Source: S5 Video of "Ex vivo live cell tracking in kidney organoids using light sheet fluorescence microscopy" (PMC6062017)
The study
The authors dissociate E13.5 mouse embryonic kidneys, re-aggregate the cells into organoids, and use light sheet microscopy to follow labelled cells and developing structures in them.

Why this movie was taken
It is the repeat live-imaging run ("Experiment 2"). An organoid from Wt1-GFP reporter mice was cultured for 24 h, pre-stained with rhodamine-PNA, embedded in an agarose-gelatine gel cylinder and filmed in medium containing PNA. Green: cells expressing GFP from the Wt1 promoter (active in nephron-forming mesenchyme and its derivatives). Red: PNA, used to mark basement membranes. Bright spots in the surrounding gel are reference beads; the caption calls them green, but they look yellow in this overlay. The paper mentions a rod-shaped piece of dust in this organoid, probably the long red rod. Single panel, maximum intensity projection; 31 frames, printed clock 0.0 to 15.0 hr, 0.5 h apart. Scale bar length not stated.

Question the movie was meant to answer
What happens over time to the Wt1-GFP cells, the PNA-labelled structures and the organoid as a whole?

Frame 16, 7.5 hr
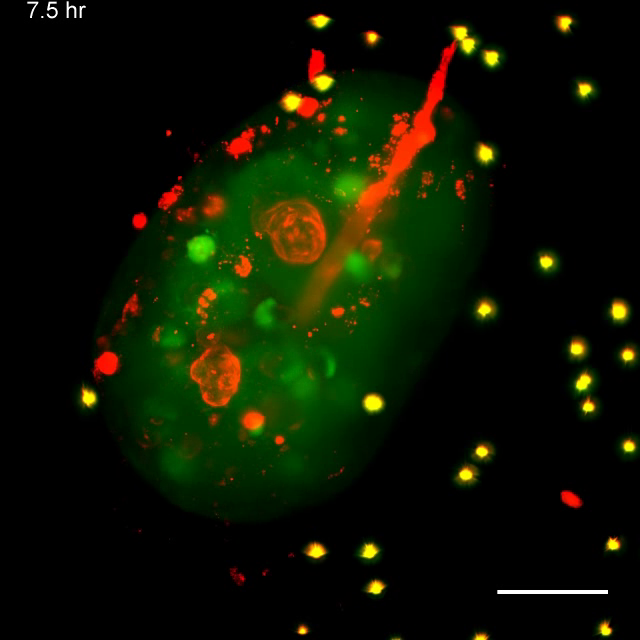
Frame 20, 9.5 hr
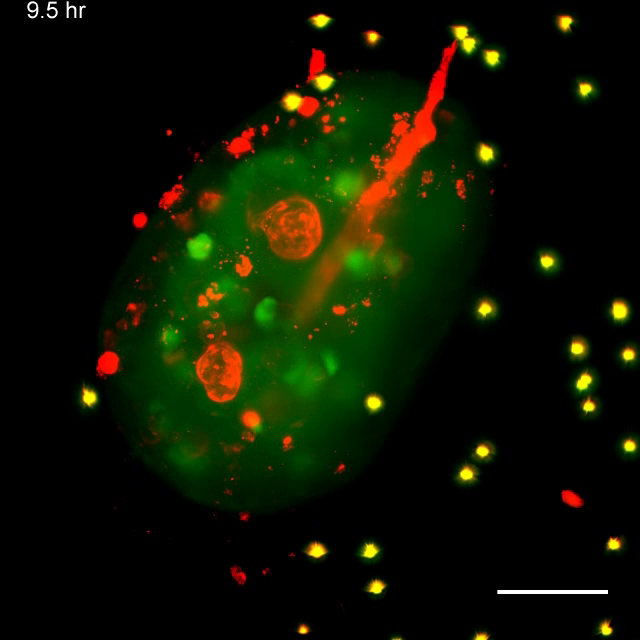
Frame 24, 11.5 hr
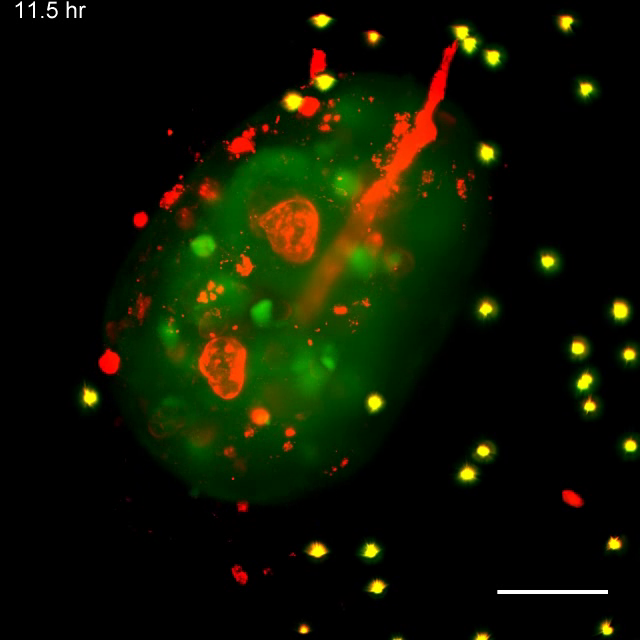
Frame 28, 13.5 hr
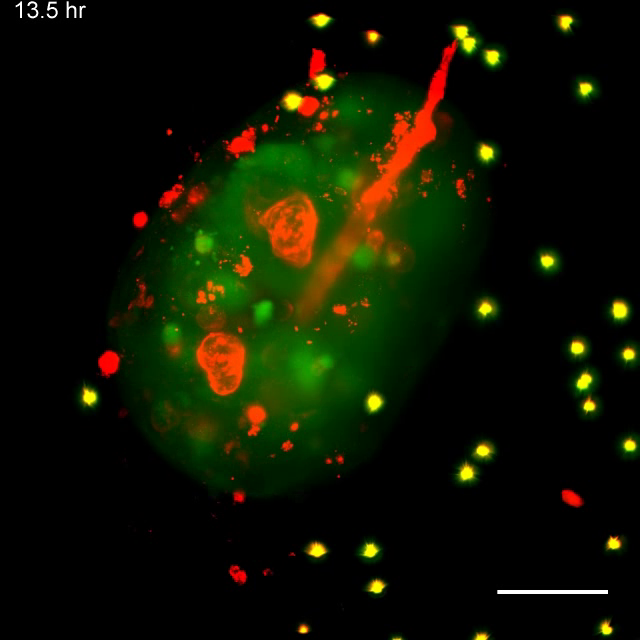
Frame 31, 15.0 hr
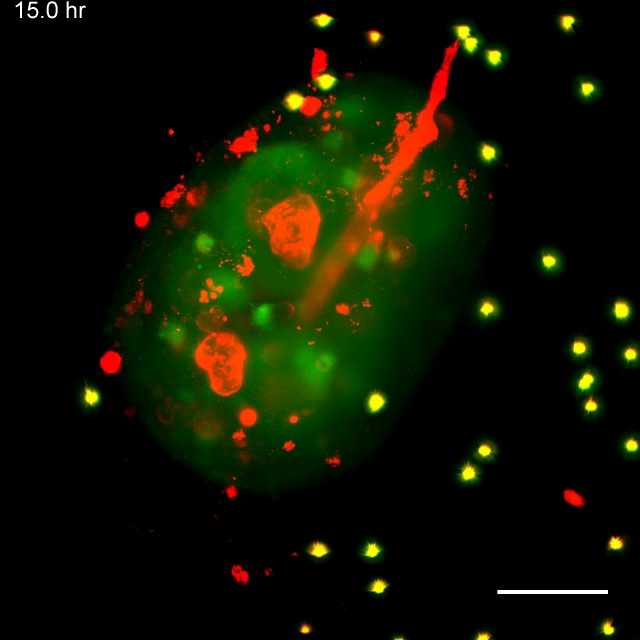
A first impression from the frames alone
A GFP crescent becomes a spot over its PNA ring within about an hour, as if a polarised vesicle had turned. Seen: the group is a thin curve on one side of the ring up to 12.5 hr, is changing at 13.0 hr, and by 13.5 hr is a round spot overlapping the ring, which stays sharp to the end. Its earlier crescent had held for hours. Inference: the vesicle may have rotated so that its GFP-rich side faces the camera, the GFP cells may have rounded up, or the wall may be closing. Rotation would mean the layered arrangement was kept rather than unstable as Note 7 suggests. Established: some epithelial spheres rotate coherently in other 3D cultures.

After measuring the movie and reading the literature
Green crescent shortens and rounds up beside ring
In one mouse kidney organoid, one small curved patch of green nephron-forming cells becomes a round spot over a neighbouring membrane ring within about an hour; cells pulling in and rounding up is the likeliest reading, but the film has no depth and cannot prove it.

The deciding tests, depth around the vesicle and cell outlines, cannot be run on this maximum projection, so what follows ranks explanations for one body in one organoid.

The shape change is real (1 of 1). In frames 25-26 the bright GFP body is a curved band; at 27 it is shorter, and from 28 it is round. At half maximum its axes go from 15.2/5.4 to 8.1/7.6 px between 12.0 and 13.5 h. At a fixed grey level the change is mainly widening, 10.3/4.7 to 9.3/8.1 px. Pasting the 12.5 h crescent on later backgrounds and sliding it gave an elongated body in 8 of 8 simulations (aspect 2.18, against 1.15-1.23 observed), so masking by the brightening neighbour does not explain it. The gel was stable.

Two parts of the description need correcting. The body was not steady: it began as a blob, became a band, looked compact at 10.5 and 11.5 h and elongated again at 12.0 h, although that last step might be a frame jump. It was also not simply the wall of the ring: it lay 15-19 px from the ring centre at 9-11 h, and most of the approach came between 12.5 and 13.5 h.

Did the vesicle turn? In the image plane the PNA bright arc drifted from 85 to 204 degrees before the event while GFP stayed at 309-326, so ring and GFP were not turning together then. That drift is unexplained. During the event the arc is too uncertain to test, and tilting out of the plane is untested. A broad cap facing the camera should look wider than the 8-10 px core, but a small patch seen end-on would fit, and the widening at fixed level is what a tilt would give as well.

The likeliest reading, about 50%, is that one or two elongated mesenchymal cells rounded up as ring and cells came together. One loosely similar case appears in S4, from one other organoid. Cell death is less likely here because the core neither dims nor shrinks at fixed level, though the paper reports death.

The paper describes Wt1-GFP cells around PNA-bounded structures, their movement and death, but not this event; Figs 4, 5, S6, S7 and S8 do not show it. Live imaging in intact kidneys already shows nephron progenitors elongating on tip epithelium, retracting and reattaching. What is left is one unresolved instance. It does not show whether the layered arrangement was kept. Re-slicing the stack at 12-14 h would decide.

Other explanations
(a) Tilt or turn of a polarised vesicle with GFP attached, about 15%. For: the body widens at fixed level and moves onto the ring. Against: a cap about 18 px long turned to face the camera should be similarly broad, but the core is 8-10 px; this needs an assumed shape. PNA arc and GFP do not turn together in the image plane: arc 85 deg at f21, then 97, 136, 159, 189 and 204 at f26, while GFP stays at 309-326 deg. This drift of the arc is itself unexplained: the ring could turn or be relit without the GFP. Across the event (f26-28) the arc hardly moves, 204, 184, 182 deg, and f28 is uncertain by about 60 deg, so in-plane turning is not tested there and out-of-plane turning is untested everywhere.
(b) Different depths, the body changing projection for another reason such as compaction or a focus change, about 20%. Sliding with masking alone is rejected (8 of 8 simulations), a shape or depth change is not.
(c) Death or condensation of the GFP cell, about 10%. The paper reports Wt1-GFP cell death and 1 other body in this movie, the upper-left clump, shrinks and dims (730 to 224 px, peak 228 to 174). Against: here the core neither dims nor shrinks at fixed level by 15 h.
(d) Codec, registration or display artefact, about 5%: blocky frames and the f24-25 jump, but the round form persists over f28-31 and the gel is stable.

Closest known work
Nearest opened: PMC6281319 (passages). Live imaging of mouse nephron progenitors over 14.5 h: elongated cells attached to ureteric tips, foot retraction or extension, detaching to divide and reattaching; more rounded cells in Wnt11 mutants. Same: elongated mesenchymal cells at an epithelium that retract within hours. Differs: whole kidneys, membrane label, cells resolved, PNA ring absent. Left as new: only that one unresolved GFP body does something compatible in a re-aggregated organoid.
PMC5018081 (passages opened): tracked cap mesenchyme; elongated shape marks attachment to tip epithelium, 25 periods annotated; intact kidney.
Search abstracts only, not opened: PMC6363379 (nephron progenitor migration and commitment), PMC4686989 (model of coherent epithelial rotation, not kidney), PMC6748995 (dissociated kidney mesenchyme forms spheres).

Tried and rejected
Half-maximum area and integrated signal as evidence of GFP loss: rejected, rising background. Automatic ring-radius fit: failed (radius at bound), so no ring-shrinking claim; replaced by hand-set centres, a fixed annulus and +/-2 px jitter. The claim that the PNA arc excludes rotation was narrowed to in-plane turning before f26. Bead centroids mostly returned no pixels; replaced by phase correlation of the gel region. Following a second GFP body ran into the merged diffuse group. The S4 segmentation uses a relative threshold and caught an edge object at f13. Sliding plus masking as the cause of the spot: rejected by simulation.

